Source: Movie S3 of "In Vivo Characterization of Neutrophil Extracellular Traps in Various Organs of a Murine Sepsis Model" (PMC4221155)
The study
The authors inject mice with lipopolysaccharide (LPS, 20 mg/kg, intraperitoneal) to model sepsis. They use multiphoton microscopy in living, anaesthetised animals to look for neutrophil extracellular traps (NETs: released DNA carrying histones and granule proteins) in several organs, and examine how they relate to leukocytes, platelets and vessel walls.

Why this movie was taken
It is part of the description of the liver. The exteriorised left lateral lobe of an LPS-treated mouse expressing EGFP under the CAG promoter is filmed about 24 h after LPS, looking at hepatic sinusoids. Green is EGFP; in this study, leukocytes are described as large, round green cells and platelets as smaller green ones. Red is an intravenously given NET label: SYTOX Orange (extracellular DNA, but also nuclei of non-viable cells), or Alexa Fluor 594 anti-histone or anti-neutrophil elastase antibody; which one was used here is not stated. Single merged panel. The printed clock runs from about 5.6 to 17.8 s; frame interval not stated. Scale bar 20 µm.

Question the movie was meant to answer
Is there red label in the sinusoids, what shape is it, where is it relative to the green cells, and does it move or change over time?

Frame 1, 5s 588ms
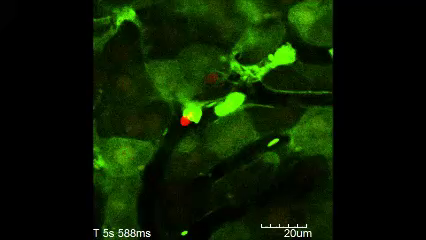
Liver sinusoids are narrow capillaries, lined by fenestrated endothelium, that carry slow blood between plates of hepatocytes; resident macrophages (Kupffer cells) sit inside and clear particles. Here the hepatocytes are the large polygonal cells with weak, uneven EGFP, and the sinusoids are the dark channels between them, because plasma is unlabelled and red cells carry little or no EGFP. In other endotoxin models, neutrophils lodge in these vessels, often with platelets, and can release DNA carrying histones and elastase. The movie asks whether such material is present, and whether it stays put or is carried off by blood.

About a day after LPS, two strongly EGFP-positive cells of leukocyte size lie close together along a sinusoid. One bears a compact, NET-label-positive body about 4 µm across, from which a dimmer extension about 3 µm long lies over the cell itself, beyond what EGFP spill-over explains. This could be NET material extruded from or clinging to the cell, but a dying cell's lobed nucleus or captured debris would also fit, and no strands reach into the lumen. A fainter labelled spot over nearby parenchyma may be a non-viable nucleus. The irregular, branched bright cell is probably a Kupffer cell. Small EGFP-positive bodies in the lower channels are platelet-sized, perhaps stretched by flow during scanning. One frame cannot show which cells are adherent.

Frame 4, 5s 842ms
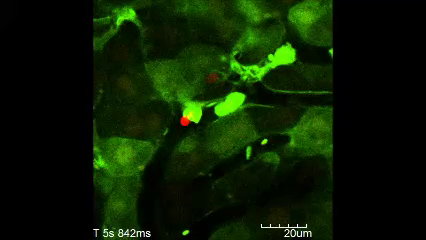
Blood is still moving through at least one sinusoid, while the leukocytes nearby stay lodged. In the channel below the leukocyte pair, a single platelet-sized body has given way within about 0.25 s to two, lying at different angles, as expected of small discs tumbling in flow, though scanning a moving object also distorts its shape. If the earlier body is one of these, it travelled roughly 4 or 12 µm, or about 15 to 50 µm/s. Both could instead be new arrivals, so speed and direction remain uncertain. The platelet-sized body at the bottom of the field barely shifts, so it may be slowed or tethered.

Both leukocytes and the NET-label-positive body keep their position and shape, so that body is not being swept off on this timescale. This suggests attachment to the cell or vessel wall, but flow right beside it is not demonstrated, and stability does not separate NET material from a dead nucleus. The presumed Kupffer cell is unchanged, as expected over so short a time.

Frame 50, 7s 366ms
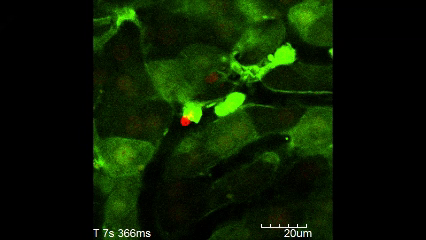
The sinusoid below the leukocyte pair is perfused, and its flow now has a direction. The two platelet-sized bodies travel in tandem down the channel, away from the bright hepatocyte at its far end, moving about 14-15 µm in 0.25 s (roughly 55-60 µm/s) before disappearing where the channel leaves the focal plane. This favours the earlier 12 µm estimate over 4 µm. The channel then runs empty until a body about 1 µm across appears at its upstream end and stays for at least 0.25 s, perhaps a platelet or fragment briefly caught on the endothelium.

The body at the bottom of the field turned, shifted about 2 µm and vanished, so it was probably slowed rather than firmly tethered.

The leukocytes and NET-label-positive body remain fixed, so the latter still looks attached. Faint label over round, often paired hepatocyte nuclei hints at a DNA dye, though autofluorescence is possible.

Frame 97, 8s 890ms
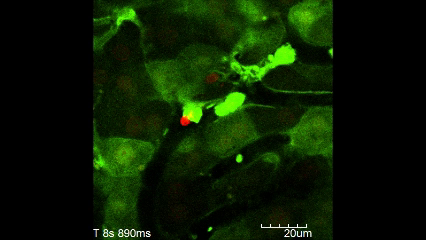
Platelet-sized bodies now trace flow in the sinusoid running directly away from the NET-label-positive body. Two appear roughly 12 and 18 µm downstream of it; the trailing one catches up until they travel side by side, and both leave within roughly 0.5 s, at about 50-75 µm/s if their identities are matched correctly. This strengthens the case that the labelled body is attached: it and its leukocyte do not move, and it sends no visible strand downstream. Whether the bodies actually passed it is not seen, and attached NET material still cannot be told from a dead nucleus.

In the sinusoid below the pair, the tiny body at the upstream end gives way to a full platelet-sized one that speeds from about 15 to nearly 60 µm/s. A second also accelerates. The earlier pause therefore probably reflects a platelet rising into the focal plane there, although brief adhesion followed by release remains possible. The channel at the bottom of the field carries several bodies too, so it is perfused.

Near the upper hepatocytes, a small EGFP-positive body jiggles without leaving, perhaps a loosely tethered platelet.

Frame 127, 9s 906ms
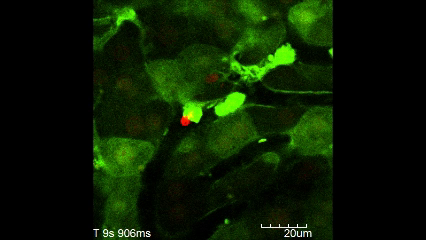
Two neighbouring sinusoids are perfused in parallel, and each carries platelet-sized bodies at its own uneven pace. Below the leukocyte pair, one body advances about 7 µm in 0.25 s (near 28 µm/s) and leaves the focal plane. After a gap, another appears at the upstream end and moves about 9 µm (near 36 µm/s), now hugging the wall. In the channel at the bottom of the field, a larger body appears to cover about 21 µm in 0.25 s (near 85 µm/s) if it is the same one, and a smaller one follows later. That channel is therefore open, so the earlier slow body there does not indicate blockage. Intermittent traffic like this probably reflects red cells, local resistance and bodies crossing the focal plane.

In the sinusoid below the NET-label-positive body, no moving body appears, but a faint elongated one stays at the channel edge, perhaps a wall-bound platelet or endothelium. The labelled body and both leukocytes stay fixed, extending the evidence for attachment without revealing its identity.

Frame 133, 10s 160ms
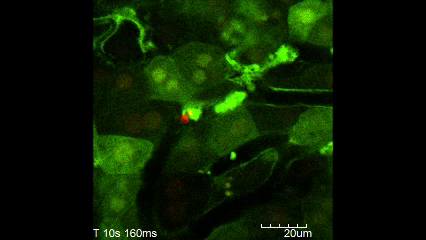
The liver has probably moved in depth, most likely with a breath, so we now see a different slice through the same cells. Paired nuclei appear in hepatocytes, the presumed Kupffer cell shows a different set of branches, and the small labelled nucleus-like spot in the parenchyma disappears, all within 0.25 s. That is too fast for a macrophage to remodel its processes or for label to clear. A bright cell entering at the far edge, by the hepatocyte at the upstream end, may likewise have been there already.

The NET-label-positive body and both leukocytes shift only about 1 µm and look smaller or less filled, as expected of a new section. In this slice the label resolves into two parts: a rounded one at the lumen side and a smaller one about 2.5 µm away, over the leukocyte. The labelled material therefore probably runs from the lumen onto or into the cell. Two joined lumps would fit a lobed dead nucleus, a partly engulfed remnant or clumped NET material; there are still no strands.

Blood still flows below the pair: if it is the same one, the platelet-sized body advanced about 14 µm, near 57 µm/s.

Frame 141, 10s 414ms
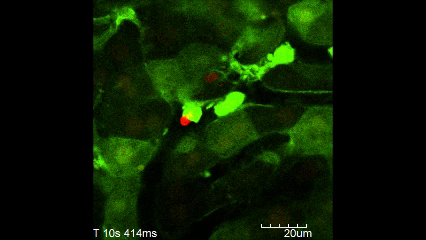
The liver has returned to roughly its earlier depth, which supports a breath: within 0.25 s the hepatocytes' paired nuclei fade, both leukocytes look full again, the presumed Kupffer cell regains a thick body with lacy processes, and the labelled nucleus-like spot beside it reappears. That spot was therefore never cleared. The bright cell at the far edge vanishes in the same step, so it probably lay at the other depth, although blood could have carried it off.

The NET-label-positive body remains on its leukocyte through this out-and-back movement, so the two move as a unit. This strengthens the case for attachment, but the body stays compact and strand-free, and a dead nucleus still fits. A small elongated body in the gap between the leukocytes may be a lodged platelet or an endothelial process.

Below the pair, one platelet-sized body sits at the channel's downstream end. It could have travelled 14 µm (about 55 µm/s), but a smaller spot was already there, so flow is not proven in this interval.

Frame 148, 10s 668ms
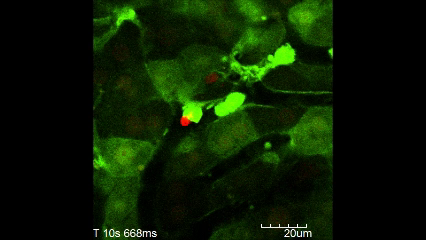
Blood is moving again, demonstrably, through the sinusoid below the leukocyte pair. The platelet-sized body at its downstream end has left within 0.25 s, and another, about 3 µm across, has entered the upstream part. The newcomer lies some 30 µm upstream of the departed body, so it is almost certainly a separate arrival, and its speed cannot be measured yet. Only one or two faint specks remain where the first body was, which fits a platelet passing over a small fixed spot and makes its earlier 14 µm transit more likely. In the bottom channel, a smaller EGFP-positive body has also appeared, so that sinusoid probably remains perfused.

The leukocytes, the NET-label-positive body and the presumed Kupffer cell shift together by well under 1 µm, probably as the tissue settles after the breath. The second leukocyte looks slightly more waisted, which a small depth change could explain without active crawling. The labelled body stays compact on its cell, while the platelet-sized bodies pass through a neighbouring channel.

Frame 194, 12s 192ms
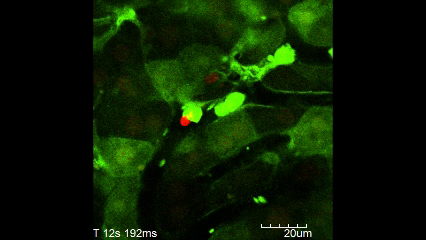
Blood flows directly past the NET-label-positive body, which earlier frames could not show. A platelet-sized body appears beside its leukocyte, swings around the labelled body about 5 µm away, and continues down the sinusoid. If it is the same body throughout, it covers about 7-8, then 6, then 10 µm in successive 0.25 s scans (near 29, 25 and 39 µm/s), turning as it goes. It therefore lags slightly beside the obstruction and speeds up once clear of it.

The lodged leukocyte leaves part of the lumen open here, and the labelled body holds against flow, which strongly favours attachment. The passing body, probably a platelet, is not captured. No strand is seen bending downstream, so a compact NET remnant or a dead nucleus both remain possible.

The two neighbouring sinusoids carry more platelet-sized bodies. Below the leukocyte pair they move at roughly 40-60 µm/s, including one close group that could be a small aggregate or chance neighbours; by the end only a tiny body remains in its upstream half.

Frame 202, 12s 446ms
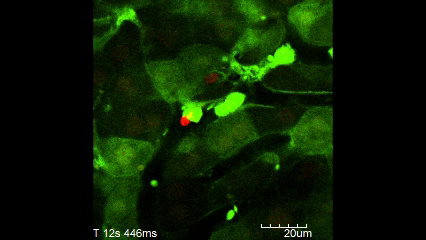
Platelet-sized bodies keep streaming through the sinusoids around the lodged leukocytes, and two may be travelling as a unit. The body that swung past the NET-label-positive material has moved another 9-10 µm downstream in 0.25 s (near 38 µm/s) and now looks rounder, as expected of a tumbling disc. It has therefore slipped past without being held. The elongated body at that sinusoid's edge stays put, consistent with a wall-bound platelet or endothelium.

In the bottom channel, a touching pair appears to advance about 14 µm (near 55 µm/s). If it is the same pair, the larger member now leads, so the two either rotated together as a small platelet aggregate or overtook one another. The body ahead of them has left, and another has appeared farther upstream, perhaps feeding this channel. The tiny body below the leukocytes is gone, so it was not firmly stuck there.

The labelled body and its leukocyte remain fixed, with no new label or strand.

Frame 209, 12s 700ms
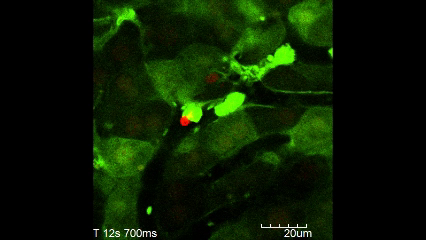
Blood keeps clearing the sinusoid past the NET-label-positive body. The platelet-sized body that went around it has travelled another 12 µm or so in 0.25 s (near 48 µm/s, after two steps near 38-39) and turned from round to elongated, consistent with a disc tumbling in flow. The increase suggests it is moving into faster blood, farther from the obstruction or nearer mid-lumen.

Two fainter small bodies now flank the labelled leukocyte, one just below it at the channel edge and one on its opposite side beside a hepatocyte. They may be new platelets slipping by on both sides, but one frame cannot show whether they are moving.

In the bottom channel the touching pair has gone from view, so it was not held there. A dim small body farther downstream could be one member out of focus, leaving the aggregate idea unresolved. The body upstream has also left its place, and a faint one about 18 µm downstream may be it.

The labelled body, both leukocytes and the presumed Kupffer cell are unchanged.

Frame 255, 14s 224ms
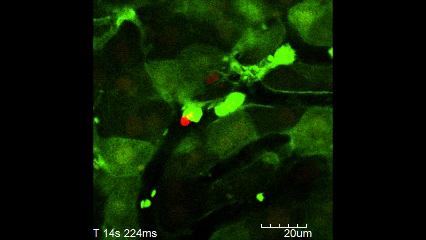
Blood passes the lodged leukocyte on both sides, but unequally, and the streams join just downstream. The body below is carried past the NET-label-positive material at about 25-35 µm/s, and another follows it. The one beside the hepatocyte creeps through the opposite gap, moving about 1, 3, then 4 µm per scan (near 5, 13 and 17 µm/s) before the joining stream takes it at about 30 µm/s. That gap is therefore probably the narrower or more obstructed one, though the body never stops for long. At about 13.5 s two bodies bracket the label, each about 5 µm from its centre, and both flow away. NETs are known to bind platelets, but this compact body captures none seen passing, so it may be poorly adhesive, not a NET, or simply not touched.

Downstream, those two come together and seem to overtake a slower elongated body (about 50-70 versus 10-30 µm/s), ending side by side ahead of it. They may be a small aggregate or chance neighbours; identities could be swapped. Lane position across the lumen, or red cells, could explain the unequal speeds.

Both neighbouring channels carry new bodies. The labelled body, its leukocyte and the wall-side body stay fixed.

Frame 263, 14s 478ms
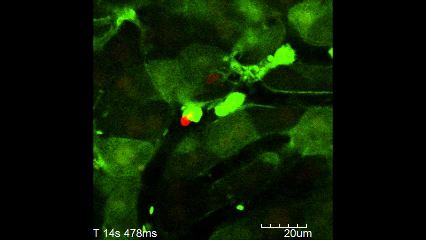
The pair of platelet-sized bodies downstream of the labelled leukocyte is still travelling together, which strengthens the idea of a small aggregate over chance neighbours. The two advance about 10 µm in 0.25 s (near 40 µm/s) and keep their side-by-side order, although the rounder one dims, probably as it leaves focus. The elongated body behind them covers only about 7-8 µm (near 30 µm/s), so the gap widens. Such a speed difference within one sinusoid could reflect lane position or unseen red cells.

In the bottom channel, a body moves about 10 µm (near 39 µm/s) and changes outline, consistent with tumbling. At the field's edge beyond the labelled leukocyte, another apparently shifts 5-6 µm and turns, hinting at slower flow in a further sinusoid. The channel below the leukocyte pair is momentarily empty of them.

No body is beside the NET-label-positive material now; it and its leukocyte remain fixed, with no strand.

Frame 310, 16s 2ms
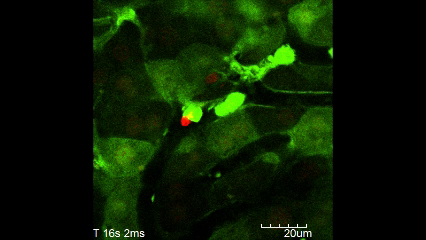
Platelet-sized bodies in the sinusoid below the leukocyte pair travel at uneven speeds. One moves at about 32, 38, then 48 µm/s; a second follows at about 32, 26, then 52 µm/s. Earlier bodies slowed over the same downstream reach, so a fixed narrowing of the channel is not supported; passing red cells, lane position or a change in driving pressure probably set the pace. Both stay in view throughout, so neither adheres. Two faint specks at the downstream end remain as bodies pass, confirming they are fixed.

In the sinusoid beyond the NET-label-positive body, the earlier cluster leaves. A new body appears 6-7 µm downstream of the label and travels on at about 35-45 µm/s, though its passage beside the label is unseen. The labelled body stays compact and fixed, still unidentified.

The bottom channel also carries traffic, near 40-50 µm/s. No depth shift recurs; because anaesthetised mice usually breathe about once a second or faster, the earlier excursion was probably an irregular deep breath or another jerk, not routine breathing.

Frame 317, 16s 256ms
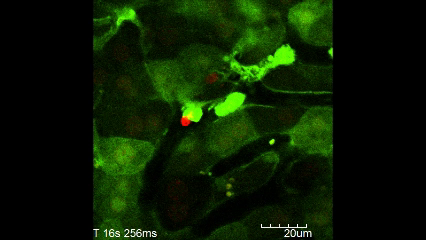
The lower part of the liver section has moved in depth again, so no new structures need to have formed. Within 0.25 s, a hepatocyte border, paired nuclei in another hepatocyte and three grains about 2 µm across come into view, while the leukocytes and presumed Kupffer cell barely change. The movement probably began partway through the scan, after the upper tissue was recorded, though tilting is possible. The grains signal in both channels and lie in or beside a hepatocyte, so autofluorescent lysosomes or lipofuscin are likelier than NETs.

This shift comes about 6.1 s after the last, superseding my note that none recurred; slow, deep breaths or sighs are plausible, but two events do not establish a rhythm.

Below the leukocyte pair, the downstream platelet-sized body is gone and a separate one appears upstream. The two fixed specks remain. The body beyond the NET-label-positive material has also gone, by flow or the depth change. The labelled body stays on its leukocyte, strand-free.

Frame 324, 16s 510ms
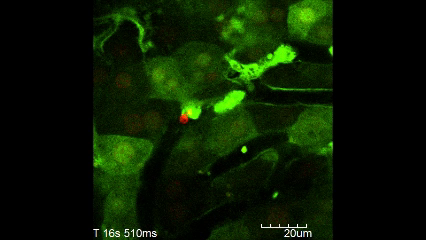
The liver's depth excursion has now reached the upper tissue, while the lower tissue is already going back. Within 0.25 s, paired nuclei appear in the hepatocyte above the labelled leukocyte, the presumed Kupffer cell and another branched cell show different processes, and the nucleus-like labelled spot dims, while the lower grains fade. This supports a brief movement caught across two successive scans rather than simple tilting. The bright cell at the far edge reappears, as in the earlier excursion, so it is probably a resident or lodged cell that was never carried off by blood.

The NET-label-positive body and its leukocyte shift together by about 1 µm. The label again splits into the same two parts, a rounded one at the lumen side and a smaller one about 2.5 µm away over the leukocyte. Finding the same pair at this depth twice means that it is a stable, lobed structure reaching onto or into the cell, not material being released or degraded. No strands appear.

Blood flow continues: below the leukocyte pair, a platelet-sized body moves about 13 µm downstream (near 50 µm/s, if the same one), and another appears in the bottom channel.

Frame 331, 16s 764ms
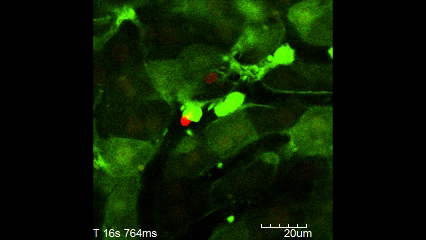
The liver has settled back to roughly its earlier depth in the upper tissue, completing a second out-and-back excursion. Within 0.25 s, the leukocytes look full again, hepatocyte nuclei above them fade, the presumed Kupffer cell regains its lacy middle, and the nucleus-like labelled spot returns. The NET-label-positive body is again solid, about 4 µm across, on its leukocyte, with its dimmer extension over the cell. Its two-part look therefore came from a different slice, not from degradation, and its attachment has survived two jolts.

The slender bodies between the leukocytes and at the downstream channel edge also reappear in place, so they are lodged or part of the wall. The bright cell at the far edge vanishes again as the tissue returns. Because it has come and gone with both excursions, it almost certainly stays put at the other depth. A small separate body near the upstream end of the channel is probably a platelet.

Blood still flows: a platelet-sized body below the pair advances about 13 µm (near 50 µm/s), and one in the bottom channel perhaps 22 µm (near 90 µm/s), if correctly matched. Another now lies about 5 µm from the label, without visible contact.

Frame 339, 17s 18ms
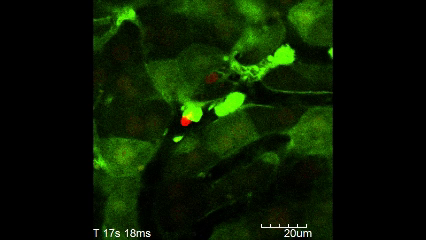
Blood carries another platelet-sized body past the NET-label-positive material without it being held. The body that lay about 5 µm from the label has moved roughly 6 µm down the sinusoid in 0.25 s (near 24 µm/s, if the same one), and it now looks larger, brighter and turned, consistent with a disc tumbling into focus. This is slower than the 30-48 µm/s of an earlier body and close to the 25-30 µm/s of another, so flow beside the lodged leukocyte probably varies as red cells share the lumen.

Below the leukocyte pair, the body has left its place; one fixed downstream speck looks brighter, perhaps because the body is leaving focus over it (about 9 µm, near 36 µm/s). The bottom channel's body has gone, and a dim one appears upstream. A faint body also appears among hepatocytes beyond the labelled leukocyte, perhaps in another sinusoid.

The labelled body, both leukocytes and the presumed Kupffer cell stay unchanged, with no strand or renewed depth shift.

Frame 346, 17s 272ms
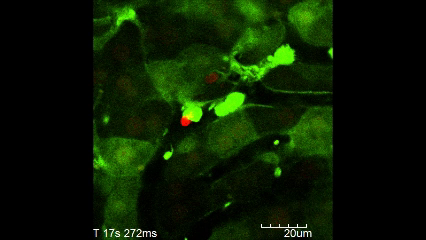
The platelet-sized body that passed the NET-label-positive material has now moved clear. It covers about 8-9 µm in 0.25 s (near 34 µm/s, up from about 24), and a thin EGFP-positive tail a few µm long trails upstream. The tail may be a membrane tether or platelet process drawn out by shear, although a tumbling body distorted during scanning could look similar. It carries no visible NET label and does not reach the labelled body, so it is not evidence of a NET strand.

The faint body among the hepatocytes beyond the labelled leukocyte has apparently moved about 9 µm, supporting a further perfused sinusoid there. Below the leukocyte pair, the fixed speck has dimmed again, consistent with a body having passed over it, and a new body enters upstream. The bottom channel's dim body has probably advanced about 11 µm (near 42 µm/s), with another appearing farther upstream.

The label, both leukocytes and the presumed Kupffer cell remain fixed.

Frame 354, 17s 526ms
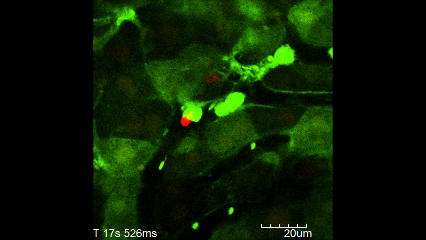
The body carrying a tail keeps it as it moves downstream, so the tail is more likely a real membrane tether or platelet process than a scanning distortion. The body advances about 5 µm in 0.25 s (near 20 µm/s, down from about 34) and looks narrower, and its upstream tail is shorter. Drag near the wall or a tether could slow it, but no attachment point is visible and it still moves, so it is not firmly held.

Below the leukocyte pair, a body travels about 10 µm (near 41 µm/s) and turns from round to elongated, consistent with a tumbling disc. In the bottom channel, two bodies now follow one another; matching them to the earlier pair implies about 65 and 105 µm/s, so at least one may be a new arrival. The faint body among hepatocytes beyond the labelled leukocyte has left view.

The NET-label-positive body stays compact on its leukocyte, with no strand or release despite continued flow.

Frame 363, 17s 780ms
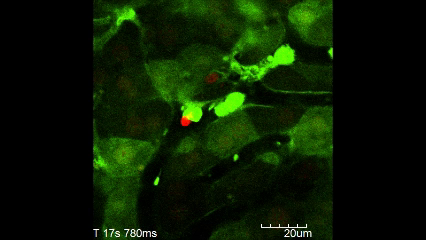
The tailed platelet-sized body is still being carried along its sinusoid, so its process does not anchor it firmly. It advances about 7-8 µm in 0.25 s (near 30 µm/s, up from about 20), and for a third successive scan a thin EGFP-positive tail, now finer and about 3 µm long, trails upstream. That persistence favours a real process or membrane tether drawn out by shear, or a platelet fragment with a tail. It carries no visible NET label.

Below the leukocyte pair, another body travels about 9 µm (near 37 µm/s) but is still well upstream of the fixed specks, while a tiny body appears at the entrance, perhaps a platelet rising into focus. Both bottom-channel bodies have gone, so neither was held there.

The NET-label-positive body ends the movie where it began: compact, overlapping one lodged leukocyte, and stationary beside flowing blood. The leukocyte itself has not been quite still: its pointed free corner has drawn in by about 0.5 µm since the start while the other leukocyte's measured edge stayed put. This hints at a living cell slowly changing shape, though a slight depth change could contribute. Attachment is well supported. Whether the body is a NET remnant, a dead nucleus or captured debris remains unresolved, and no release or shedding was seen.

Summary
In this liver, about 24 h after LPS, flowing blood and lodged cells share the sinusoids. Two strongly EGFP-positive leukocytes stay in place from 5.6 to 17.8 s, one of them bearing a NET-label-positive body about 4 µm across. Platelet-sized bodies pass through at least three neighbouring sinusoids, mostly at 20-60 µm/s where they can be matched between scans. From about 11.4 to 13.7 s, several pass within roughly 5 µm of the labelled body, on both sides of its leukocyte; one creeps through the hepatocyte side at only 5-17 µm/s. This cell therefore narrows the lumen without closing it. Another body passes at 16.8-17.3 s and ends the movie downstream with a thin tail.

The liver moves in depth twice, at 10.2 s and at 16.3-16.5 s, probably with deep breaths. Hepatocyte nuclei, a bright cell at the field's edge and different processes of the presumed Kupffer cell come into view, then the earlier slice returns. The labelled body stays with its leukocyte both times. Over the movie the leukocyte's pointed corner draws in by about 0.5 µm. No release, growth or shedding is seen.

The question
The movie answers this partly. It clearly shows label at one place in a sinusoid: a compact body without strands, protruding into the lumen, with a dimmer extension about 3 µm long over one leukocyte (5.588 s, 17.780 s). It keeps its position over about 12 s. At 10.160 and 16.510 s it looks like two parts about 2.5 µm apart; this reverses, so it reflects a different slice through a lobed structure. Passing bodies at 11.4-13.7 s show that it resists nearby flow, which supports attachment to the cell or wall. The body's core is saturated, so a small loss of label could be missed. A fainter labelled spot beside the presumed Kupffer cell looks like a nucleus. The movie does not establish that the body is a NET: the label is unspecified, and a dead nucleus or captured debris fits. In another movie of this study, titled as linear anchored NETs in the cecum, strands are plainly visible; in the one titled as cell-free DNA in liver sinusoids, the label forms compact, stationary, rounded bodies much like this one. In infected mouse liver, Kupffer cells and hepatocytes can take up a DNA dye without histone or elastase, so one label alone cannot identify a NET (PMC4389265).

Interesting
The labelled leukocyte stays brightly EGFP-positive and slowly changes outline, although a ruptured cell should lose soluble EGFP. With a lobe of label over it at both depths, the cell may be holding or engulfing another cell's remains, perhaps a lobed neutrophil nucleus, or releasing DNA while its membrane is intact. Confidence is low to moderate. Z-stacks with a membrane marker, histone and elastase antibodies, and a Ly6G or F4/80 label would help.

Platelet-sized bodies pass the label without visible capture, although NETs can act as a scaffold for platelets in other work (PMC8674622). The material may be poorly adhesive, or the bodies may never touch it. Passage is well supported; the reason is a guess. Anti-CD41 labelling with fast volumetric imaging, before and after DNase, could test this.

One passing body trails a thin tail in three successive scans (17.272-17.780 s). It could be a shear-drawn tether, a platelet process or a fragment. Confidence is moderate that it is real, low about its identity. Faster line scanning with CD41 and a membrane dye, compared with untreated mice, would test it.

